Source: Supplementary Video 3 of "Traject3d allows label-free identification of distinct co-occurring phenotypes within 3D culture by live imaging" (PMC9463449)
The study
Single cells of the human prostate cancer line PC3 and its sublines are plated on a thin layer of matrix, where they grow into spheroids. Phase-contrast images are taken hourly for days. Software measures size, shape and movement, assigns each object at each time to one of 16 states (A to P), and groups tracked spheroids with similar state sequences into 23 'trajectories'.

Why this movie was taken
It animates one group, Trajectory 3. Left to right: a motif whose letter heights give the proportion of the group in each state, per 12 h interval; a PCA map of state outlines, with transitions between states (lines) and maintenance of a state (circles) in grey by proportion; phase images of one computationally chosen representative spheroid, its outline coloured by current state (same colours as the letters); a plot of Area, Displacement and DistanceTraveled against frame number. No fluorescent marker. Clock at lower left, 1 to 96 hrs. No scale bar; which PC3 line or treatment the spheroid comes from is not stated.

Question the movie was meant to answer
How do state, size, shape and movement behave over time in this group?

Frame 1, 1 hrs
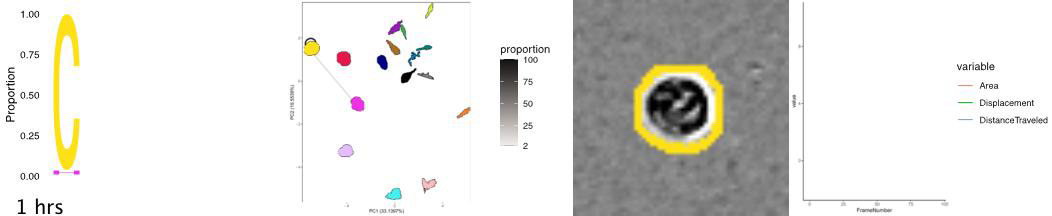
PC3 cells come from a prostate cancer bone metastasis and lack functional PTEN and p53. Plated singly on a thin layer of matrix, they grip it through integrins and can divide into a multicellular spheroid. The outline of such a spheroid reflects a balance. Cortical actomyosin tension and cell-cell adhesion pull it into a compact ball, whereas actin-driven protrusion and traction on matrix stretch it into lobes or spindles and can move it. This experiment asks how that balance, along with growth and movement, plays out over four days in spheroids that share one history, Trajectory 3.

At the start, rounding forces dominate. The representative is nearly circular, with a smooth edge, a continuous phase halo that suggests a thick, domed body, and no visible protrusions. It is in state C, as is almost the whole group in this first 12 h interval; a sliver occupies one other state, joined to C by only a faint transition line, so most members are holding their shape. The mottled interior could be organelles and a nucleus in one large cell or a few tightly packed cells; without a scale bar or nuclear marker I can't tell. Growth and movement have no plotted history yet.

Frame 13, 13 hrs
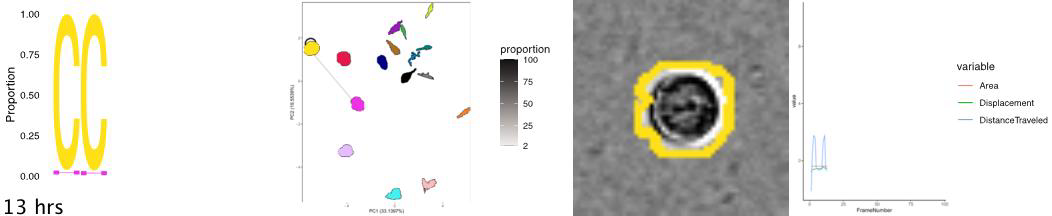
The spheroid grows while keeping its rounding program through the first half day: its outlined area is already about 20% larger than at the start, yet contractile tension at its cortex still outweighs protrusion. Its body stays domed and circular, and state C again accounts for nearly the whole group in the second 12 h interval. The one departure, at 7 hrs, is brief: the representative enters the group's minor state when its traced outline grows a short tail, then is back in C by 8 hrs. No cell process is visible under that tail and the halo is weak there, so it is more likely a tracing error than a protrusion, though a very thin process can't be excluded.

The interior mottling rearranges between hours, so the contents are active. No division is visible.

DistanceTraveled has spiked near 3 and 11 hrs, but the same spikes appear at the same hours in the movies of Trajectories 1 and 2, and the spheroid moves no farther past neighbouring specks in those hours than in others. The traces are therefore probably group averages, and the spikes probably a plate or stage shift. They do not report this spheroid's own size or movement.

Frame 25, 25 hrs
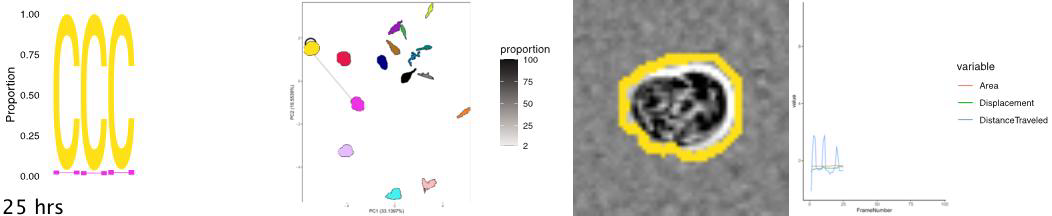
The representative most likely divides between 13 and 14 hrs. The single, smooth, circular body of 13 hrs is replaced an hour later by two rounded, nearly equal units separated by a complete bright seam, as expected just after cytokinesis of a cell that had rounded up for mitosis. No chromosomes or furrow ingression are resolved, so two existing cells separating or turning into view remain possible.

The two lobes press together at 15 to 16 hrs and form a circle again by 17 hrs, which suggests that adhesion and cortical tension pull the daughters together. The body then becomes oval along a tilted axis. A seam across its waist returns at 22 hrs, and notches follow at 23 and 25 hrs as the cells loosen or turn.

Growth continues: the outlined area at 25 hrs is about 1.6 times its starting value, though flattening could contribute. State C holds throughout, even at 14 hrs, and again fills nearly all of the third group interval, so this remodelling falls within one shape class. The DistanceTraveled spike near 20 hrs is again shared with other trajectories, so it says nothing specific about this cluster.

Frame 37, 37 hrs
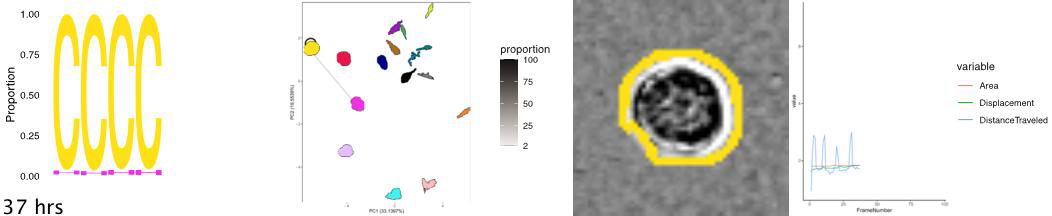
The cluster alternates between loosening and recompacting, with cell-cell adhesion and cortical tension winning each time. At 27 hrs two rounded lobes meet at a deep cleft, supporting the two-cell reading. The cleft closes by 28 to 29 hrs, and by 31 hrs the body is a compact circle. It is still nearly round at 33 hrs, is pinched at the waist at 34 hrs and opens at 35 hrs into about three lobes around a bright, branched gap. It is oval again at 36 hrs and nearly round at 37 hrs. Three lobes suggest at least one further division, perhaps during the compact phase, but no mitotic figure is resolved, and cells turning into view could look similar.

The outlined area rises by only about 10% over this interval, to roughly 1.7 times its starting value, so any division partitions existing volume more than it adds to it. Relative to nearby specks the cluster drifts only a small fraction of its diameter. The DistanceTraveled spike near 31 hrs occurs in other trajectories too and matches no unusual step of this cluster. The group remains almost entirely in C through the fourth interval.

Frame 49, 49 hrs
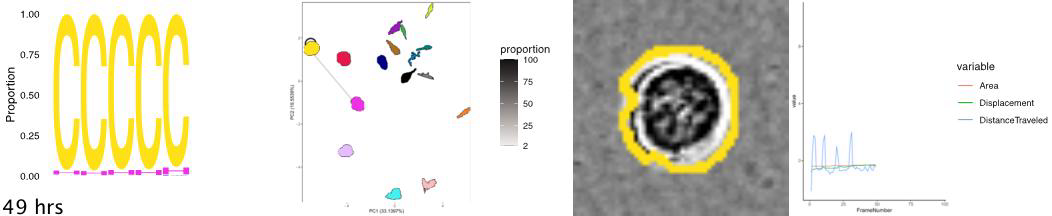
The cluster holds a more compact form: cohesion and cortical tension now keep it together without the deep clefts seen earlier. It tapers at 39 hrs, shows a curved seam around a rounded unit at 41 hrs, probably one cell within the cluster, then loses that seam by 43 hrs. It broadens into an oval at 47 hrs and is nearly circular again at 49 hrs. Tighter junctions could explain the shallower shape changes, but cells stacked along the viewing axis would also hide clefts.

The interior pattern still changes between observations, so cells or their contents keep rearranging inside a stable boundary. Growth is slow: the outlined area rises by about 10% over the interval, to nearly twice its starting value, and no division is visible. Against nearby specks the cluster only jitters from hour to hour.

The notch at 49 hrs follows a broken halo fringe, so it is weak evidence of protrusion. In the group, the minor state's share rises slightly in the fifth interval, from about 3% to 5%, perhaps because a few members are beginning to leave C.

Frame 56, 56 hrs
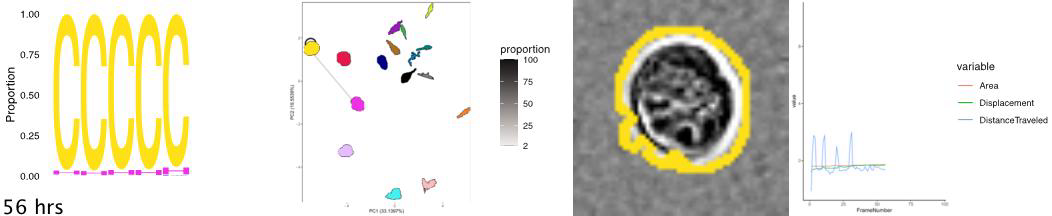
The cluster grows while keeping its cells bound inside one rounded boundary as they rearrange beneath it. At 51 hrs the body broadens and a bright seam crosses almost its whole width, most likely the interface between two cells or groups of cells. By 53 hrs the body is compact and round again, with only a fainter midline. At 55 hrs it widens, with several seams marking off units toward one side, and at 56 hrs it is elongated along another axis and its interior is mottled again.

A seam that appears within an hour and soon fades fits cells shifting or briefly loosening. The return of clear seams also suggests that the smooth phase around 49 hrs hid cell borders. A division during this interval cannot be excluded, because no mitotic figure would be resolved.

The outlined area fluctuates hourly but at 56 hrs is about 30% larger than at 49 hrs and 2.4 times its starting value. Some of that could be flattening, but cell growth, with or without division, is the likelier main source. State C persists and the cluster stays in place: remodelling and growth without migration.

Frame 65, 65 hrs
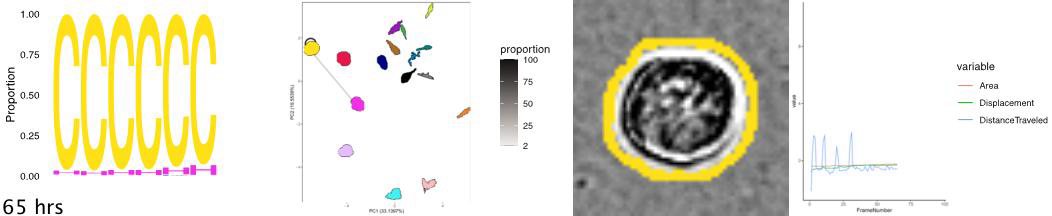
The cluster's cells keep pushing its boundary out of round, and cohesion and cortical tension restore it within an hour or two. The body is a smooth oval at 59 hrs, bluntly triangular at 61 hrs and oval again at 62 hrs. At 63 hrs one end forms a rounded lobe with a shoulder beside it, and a bright oblique seam crosses the interior. By 65 hrs both are gone and the body is nearly circular. The blunt corners look like whole cells bulging as they shift past one another, since no thin process extends into the matrix. The seam is probably a cell-cell interface turning into view; a division could also produce the lobe, but no mitotic figure is resolved.

Growth slows after the preceding rise: the outlined area stays within about 10% of its 56 hrs value, at roughly 2.5 times the start, and the cluster makes only small hourly steps relative to nearby specks. This activity therefore reshapes the body more than it enlarges or moves it. The representative remains in C, while the group's minor state gains slightly in the sixth interval, to about 7%, as if a few members were leaving the round class.

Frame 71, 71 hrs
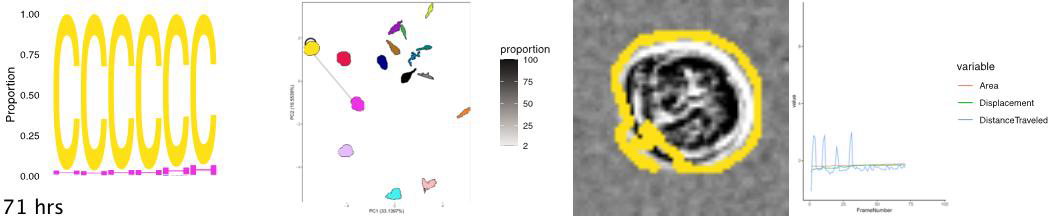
The cluster's cells keep shifting against one another while their cohesion holds the body compact. Branched bright seams appear inside at 66 and 68 hrs, a pattern expected where three or more cells meet, which supports a cluster of at least three cells. Each seam pattern is gone or reoriented an hour later, so rearrangement remains likelier than a new division; no mitotic figure is resolved. The body broadens with a blunt corner at 69 hrs, becomes more angular at 70 hrs and is rounder again by 71 hrs.

The switch into the minor state at 67 hrs, reversed by 68 hrs, is probably not a real shape change: the traced outline cuts across the lower margin while the body stays largely rounded. The outline cuts inward again at 71 hrs. Such errors could also inflate the group's minor-state share, so its small rise need not mean that members are losing roundness. The outlined area fluctuates around 2.5 times its starting value without a lasting rise, and the cluster stays close to its place, so this is a phase of internal rearrangement more than growth.

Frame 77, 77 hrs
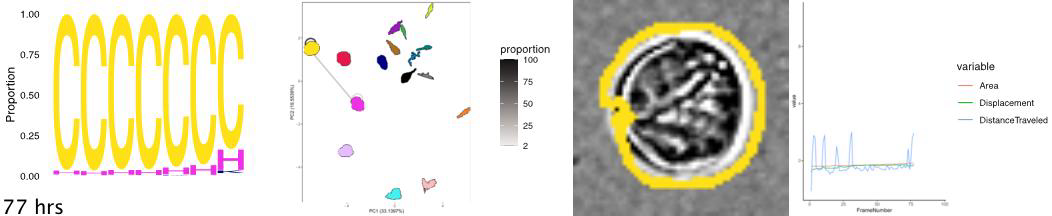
The cluster enters a new phase of growth while its cells keep rearranging, and a cleft between them now probably reaches the surface. Branched seams at 74 hrs outline at least three units, a curved seam bounds a domed unit at 75 hrs, and by 76 hrs the interior is mottled again. At 77 hrs long oblique seams converge on a notch where the halo bends inward, so the notch looks at least partly real, a gap between neighbouring cells, even though outline errors have occurred there. The outlined area is about a quarter larger than at 71 hrs and 3.2 times its starting value, probably from cell growth and division, although flattening could add to it.

The DistanceTraveled spikes near 73 and 77 hrs recur at the same hours in other trajectories, so they probably reflect a plate or stage shift and are not evidence that this cluster moved.

The representative remains in C, but the minor state, H, roughly doubles to about 13% of the group in the seventh interval, with a trace of state K. A rise of that size makes it more likely that some members are becoming less round, though tracing errors may contribute.

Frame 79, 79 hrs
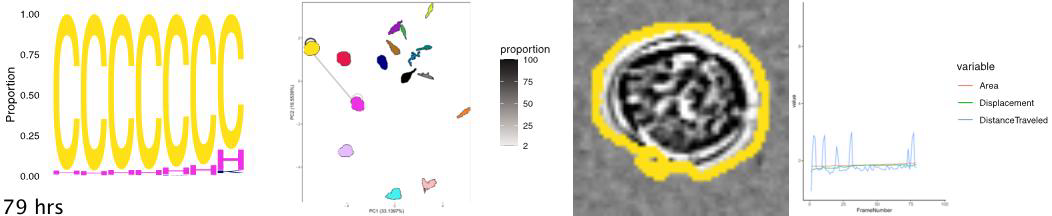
The cluster's cells close the cleft seen at 77 hrs within an hour, so cohesion and cortical tension again bring the surface back to a continuous curve. At 78 hrs the halo runs smoothly across that flank and the long converging seams have broken up into mottling, while a blunt corner with a flattened side appears on the opposite flank, probably a cell bulging as its neighbours shift. By 79 hrs that corner has smoothed into a broad oval with short, branched bright seams near the centre, so cell interfaces are probably turning into view again.

Such fast closure fits a shallow gap between adherent cells, but part of the 77 hrs notch may have been a tracing error: the outline's irregular tag now sits on the lower margin, beside a largely intact halo.

The outlined area peaks at 78 hrs and falls back at 79 hrs, to about 3.2 times its start, as expected if the bulging cell briefly broadens the body. The cluster shifts only a few per cent of its diameter relative to nearby specks, with no sign of migration. The representative remains in C.

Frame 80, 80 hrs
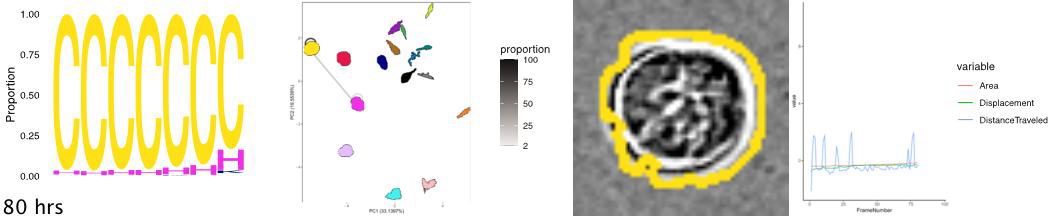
The cluster draws in from a broad oval to a rounder body, as expected if cohesion and cortical tension are still rounding it between bouts of cell rearrangement. Its outlined area hardly changes within the hour, at about 3.2 times the start, so this is a change of shape and not a loss of volume. The edge fringe is doubled on one flank and single on the opposite one, which could reflect uneven height or focus and does not by itself show cells pulling up.

Inside, the short central seams have been replaced by longer oblique ones that nearly meet near the middle. They border a smoother, greyer region against one flank, probably one cell lying beside its neighbours. Because the pattern changed within an hour and no mitotic figure is resolved, turning or sliding of cells remains likelier than division.

The traced outline is jagged along the lower flank, but the halo beneath it is largely unbroken, so these tags are probably not protrusions. The representative stays in C and keeps its place relative to nearby specks.

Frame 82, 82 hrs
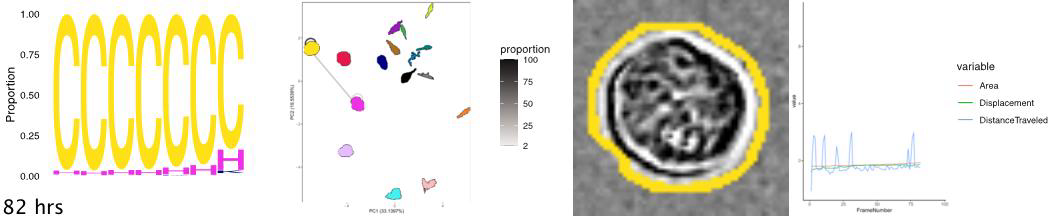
The cluster's cells go through another bout of rearrangement while the boundary they share holds and expands. At 81 hrs two thick bright seams, offset and roughly parallel, divide the interior, probably as cell borders turn into view or loosen. By 82 hrs they have largely dispersed into finer mottling, with a bright curled feature low in the body that could be a small rounded cell, a fold between cells or vesicles. No mitotic figure or new lobe accompanies it, so division is not supported.

The outline's jagged tags are gone by 82 hrs and the body is a broad, nearly round form, strengthening the view that those tags were tracing errors.

The outlined area at 82 hrs is about 14% larger than at 80 hrs and 3.6 times the start. A rise that fast probably includes some flattening, or the outline's return to the true edge, on top of steady growth. The representative stays in C and does not leave its place: turnover of internal arrangement with growth but without migration.

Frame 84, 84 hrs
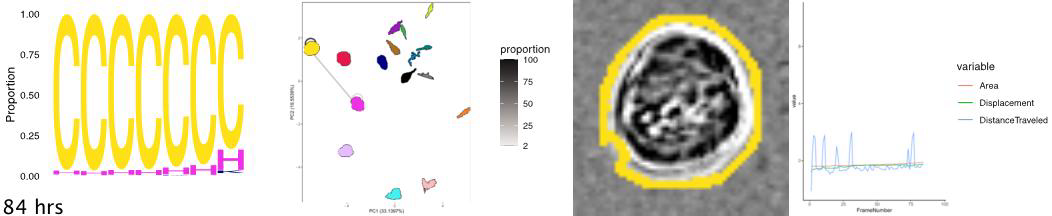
The cluster's cells briefly arrange themselves around a shared meeting point, then shift again. At 83 hrs a bright, branched gap opens near the centre, with at least three smoother, rounded units around it, the clearest sign yet of several cells packed side by side. By 84 hrs the gap has closed or turned out of view, leaving a smoother upper half and a lower half full of coarse bright granules. The gap's short life argues against a stable lumen.

The curled feature seen at 82 hrs is not recognisable afterwards: bright granules lie near the lower margin toward one flank at 83 hrs and toward the other at 84 hrs. They could be vesicles, debris or fragments of a dying cell carried by shifting cells, or separate structures coming into focus, so a small rounded cell there has little support.

The body is slightly narrower but stays round, with an outlined area about 3.4 times the start. The outline's notch at 84 hrs overlies an unbroken halo, so it is probably a tracing error. State C persists and the cluster shows no sustained movement.

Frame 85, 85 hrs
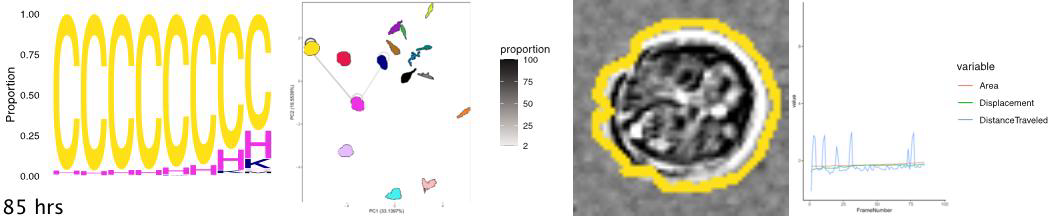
The cluster's cells round up individually against one another while adhesion still holds them together. The coarse granular interior of 84 hrs gives way to several domed units, perhaps four, separated by bright seams. One curved seam bounds a rounded cell low on the flank where the traced outline dents inward. There the body margin is scalloped and the halo weak, so a shallow cleft between bulging cells is plausible, though the dent may be partly a tracing error; the opposite flank stays smooth. The reorganisation within an hour favours turning or sliding over division, and no mitotic figure is resolved.

The representative remains in C, with its outlined area at 3.7 times the start. The group diverges further: in the eighth interval C falls to about 72%, H rises to about 17% and K reaches roughly 6%, with traces of other states. Transition lines link C to H and H to K, which would fit some members losing roundness stepwise through H. Weaker cohesion, lower cortical tension or simply crowding in larger clusters could cause this in a minority, and tracing errors may inflate it; the motif cannot show the cause.

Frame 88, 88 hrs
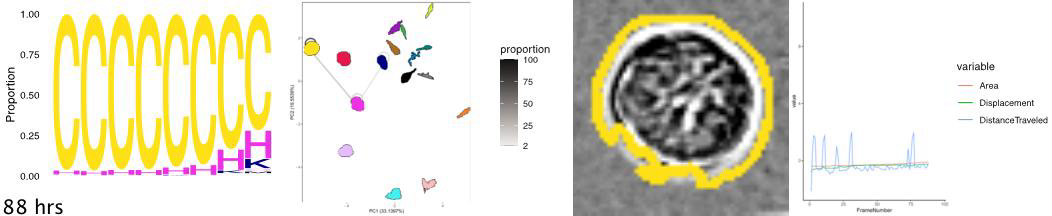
The cluster's cells pull their scalloped flank smooth and then re-form a central gap, so rounding forces still prevail over the bulging of individual cells. By 86 hrs the separate domes have given way to an oval body, tapered toward one flank, with a bright cavity-like patch above a dark curved band. The band could suggest a metaphase plate, but it borders the gap and no clear rounded cell surrounds it, so it is more likely the gap's shaded edge.

At 87 hrs the body is rounder, the patch has broken into scattered bright spots, and a seam reaching the margin bounds a rounded unit, probably one cell. By 88 hrs branched seams radiate from near the centre. A gap like that at 83 hrs has thus recurred in changing form, which fits separation between shifting cells better than an established lumen.

The outline's jagged tags at 88 hrs lie outside a mostly continuous halo, so are probably tracing errors. State C persists, and the outlined area holds at about 3.6 times the start.

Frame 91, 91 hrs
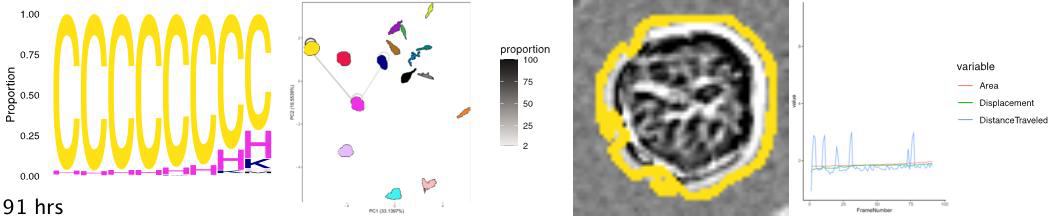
The cluster's cells keep a shared central meeting point for about three hours, then rearrange around it. The branched seams of 88 hrs widen at 89 hrs into a thick, three-armed bright gap, with smoother regions between the arms that are probably individual cells. At 90 hrs the gap narrows into several seams still converging near the centre as the body rounds up. The gap's shape changes hourly, but the junction itself can persist. Without polarity or junction markers, a lumen still isn't supported.

By 91 hrs two long seams run across the cluster around a small dark oval, possibly a cell or part of one wedged between neighbours. The body turns angular, with one flattened flank and a scalloped lower margin opposite, where a cell probably bulges; the outline's dents exaggerate this.

The representative stays in C while it continues to enlarge, reaching about 3.9 times its starting outlined area. It makes no sustained move relative to nearby specks, so the reshaping remains local.

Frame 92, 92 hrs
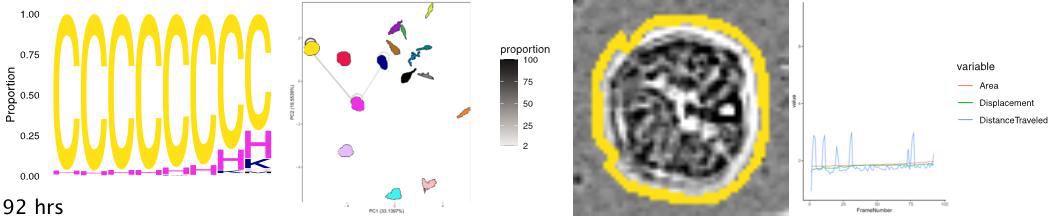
The cluster's cells smooth out the scalloped margin of 91 hrs while rearranging inside it, so cohesion and cortical tension again override a local bulge. The body is broad and rounded, with one flank still flattened, and the lower halo is more continuous. The two long seams have given way to a short, thick, branched gap off-centre, which fits cells turning or sliding around a shifting meeting point.

The small dark oval between the seams can't be followed. In its place, a dark band runs from the gap to a compact bright spot with a dark rim near the flattened flank. That spot could be a vacuole, a small pocket between cells or a rounded, dying cell; one frame cannot separate these, and it is not evidence for a lumen or division.

The representative stays in C, with its outlined area about 4.1 times the start. Its centre moves only about 2% of its starting diameter relative to nearby specks during this hour, so there is no sign of migration.

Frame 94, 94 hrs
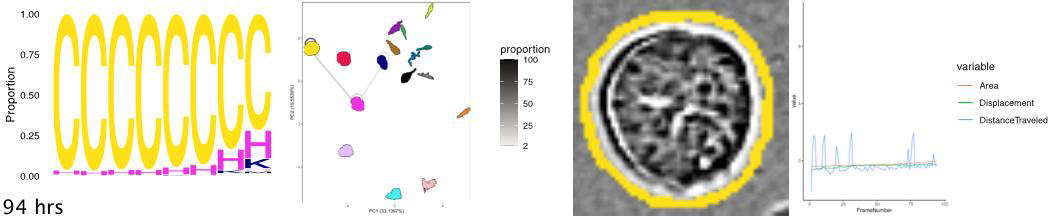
The cluster's cells round the shared surface almost completely while shifting against one another inside it. At 93 hrs the flattened flank of 92 hrs has curved out. Long seams now cross the body and fork toward the lower margin, where one reaches a dent in the outline, probably a shallow cleft between two cells. By 94 hrs the dent is gone, the body is nearly circular with a continuous halo, and an arched seam bounds a domed unit that is probably one cell. This again fits cohesion and cortical tension resealing the surface as cells shift.

The dark-rimmed spot of 92 hrs has no exact match later. Smaller bright spots sit progressively lower along the same flank, which could mean material carried by moving cells, but hourly sampling cannot confirm their identity. A dying cell therefore gains no support.

The outlined area reaches about 4.4 times its starting value, the largest so far, while the cluster steps only 2 to 4% of its starting diameter per hour. The representative grows in place and remains in C.

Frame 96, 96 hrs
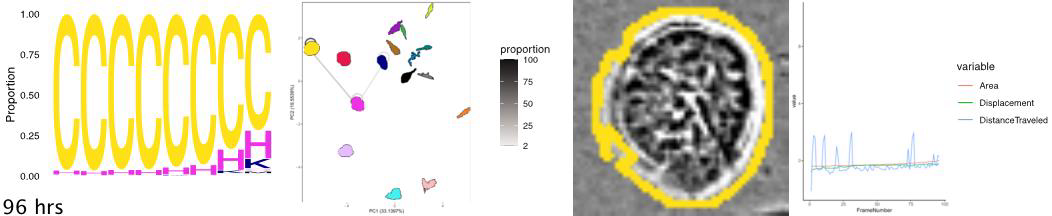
The cluster's cells end the movie still rearranging inside a boundary that bends but holds. At 95 hrs a branched central gap reappears above a domed unit, probably one cell, and one flank flattens. By 96 hrs the gap has broken into finer mottling, and a long oblique seam runs from near the centre toward the lower margin. The body now tapers to a smoother, greyer end, probably a cell bulging out, so the near-circular form at 94 hrs was another passing phase. The outline's hook at 96 hrs lies outside an intact halo, so it is probably a tracing error and not a protrusion.

The representative finishes in C with about 4.2 times its starting outlined area, close to a doubling in diameter. Over four days, rounding forces have outweighed spreading while the cluster grew substantially, most likely by division and cell enlargement, without sustained migration. In the group, about 72% remain in C during the last interval; the later shift to H and K suggests that this balance is less secure in a minority, for reasons the movie cannot identify.

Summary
PC3 cells on matrix form a round spheroid when cell-cell adhesion and cortical tension outweigh protrusion and traction, and that balance held here while the spheroid grew. The representative began as a small, smooth, domed body (1 hrs). A clean split into two nearly equal units between 13 and 14 hrs, then three lobes at 35 hrs, suggest that it became a cluster by division, though no mitotic figure was resolved. From about 51 hrs, seams between cells shifted hourly, and branched gaps came and went (83, 88 to 90, 95 hrs), while bulges and clefts resealed within an hour or two.

At constant magnification, the outlined area rose to 1.6 times its start by 25 hrs, 1.9 by 49, 2.4 by 56, 3.2 by 77 and 4.2 by 96. If the body stayed round in depth, that is roughly eightfold in volume, probably through proliferation plus cell enlargement. Sustained migration never appeared. In the group, a minority left the round state late. In earlier work PC3 cultures likewise gave round, locally spread and spindle-shaped structures, and invasive chains arose from clusters that first grew as spheres (PMC7955138); this representative shows only the round growth phase.

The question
The movie answers partly. State and shape are clearest: C fills nearly all of the early intervals, and the representative leaves it only at 7 and 67 hrs, probably through tracing errors. H is about 3% at first, 7% in the sixth interval and 13% in the seventh (79 hrs). In the eighth, C falls to about 72%, with H about 17% and K about 6%, and C-H and H-K links (88, 96 hrs).

Size and movement of the representative must be read from the images. The plotted traces are nearly identical in the movies of Trajectories 1, 2 and 3, even though the Trajectory 1 representative neither grows nor changes internally, so they are probably group averages. The DistanceTraveled spikes near 3, 11, 20, 31, 73 and 77 hrs fall at the same hours in those movies and match no consistent extra motion past nearby specks here, so a plate or stage shift is likelier than cell movement. Relative to those specks the spheroid steps about 3% of its starting diameter per hour and had drifted only about a quarter of a diameter by 36 hrs. One representative cannot show group variability.

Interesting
1. The cells rearrange within a stable boundary. Seams reorient hourly (51 to 53, 83 to 85 hrs). An apparently inert object in the Trajectory 1 movie keeps its internal pattern for all 96 hours, so the change here is not imaging noise. Simple turning in the image plane does not explain it either: rotating one hour onto the next matches no better than hours taken far apart. Neighbour exchange, rolling out of plane or division remain; moderately sure of rearrangement, and focus changes could contribute. Test with nuclear and membrane reporters, imaged in 3D every few minutes, with and without myosin inhibition.

2. Branched central gaps recur (83, 88 to 90, 95 hrs). They could be transient separations between cells or attempts at a lumen; lumens have been reported in some modified PC3 spheroids (PMC7955138). I favour separations, with low to moderate confidence. Test with extracellular dye and staining for apical, junction and cell-death markers.

3. Some spheroids leave roundness late, perhaps through H towards K (79, 88 hrs). Crowding as clusters enlarge, matrix remodelling or weaker cohesion could cause this. I am fairly sure of the group shift, but unsure of its cause or whether individuals pass stepwise, since tracing errors may inflate H. Test by retracing individual spheroids, imaging longer, and perturbing E-cadherin, integrin or myosin while monitoring size.

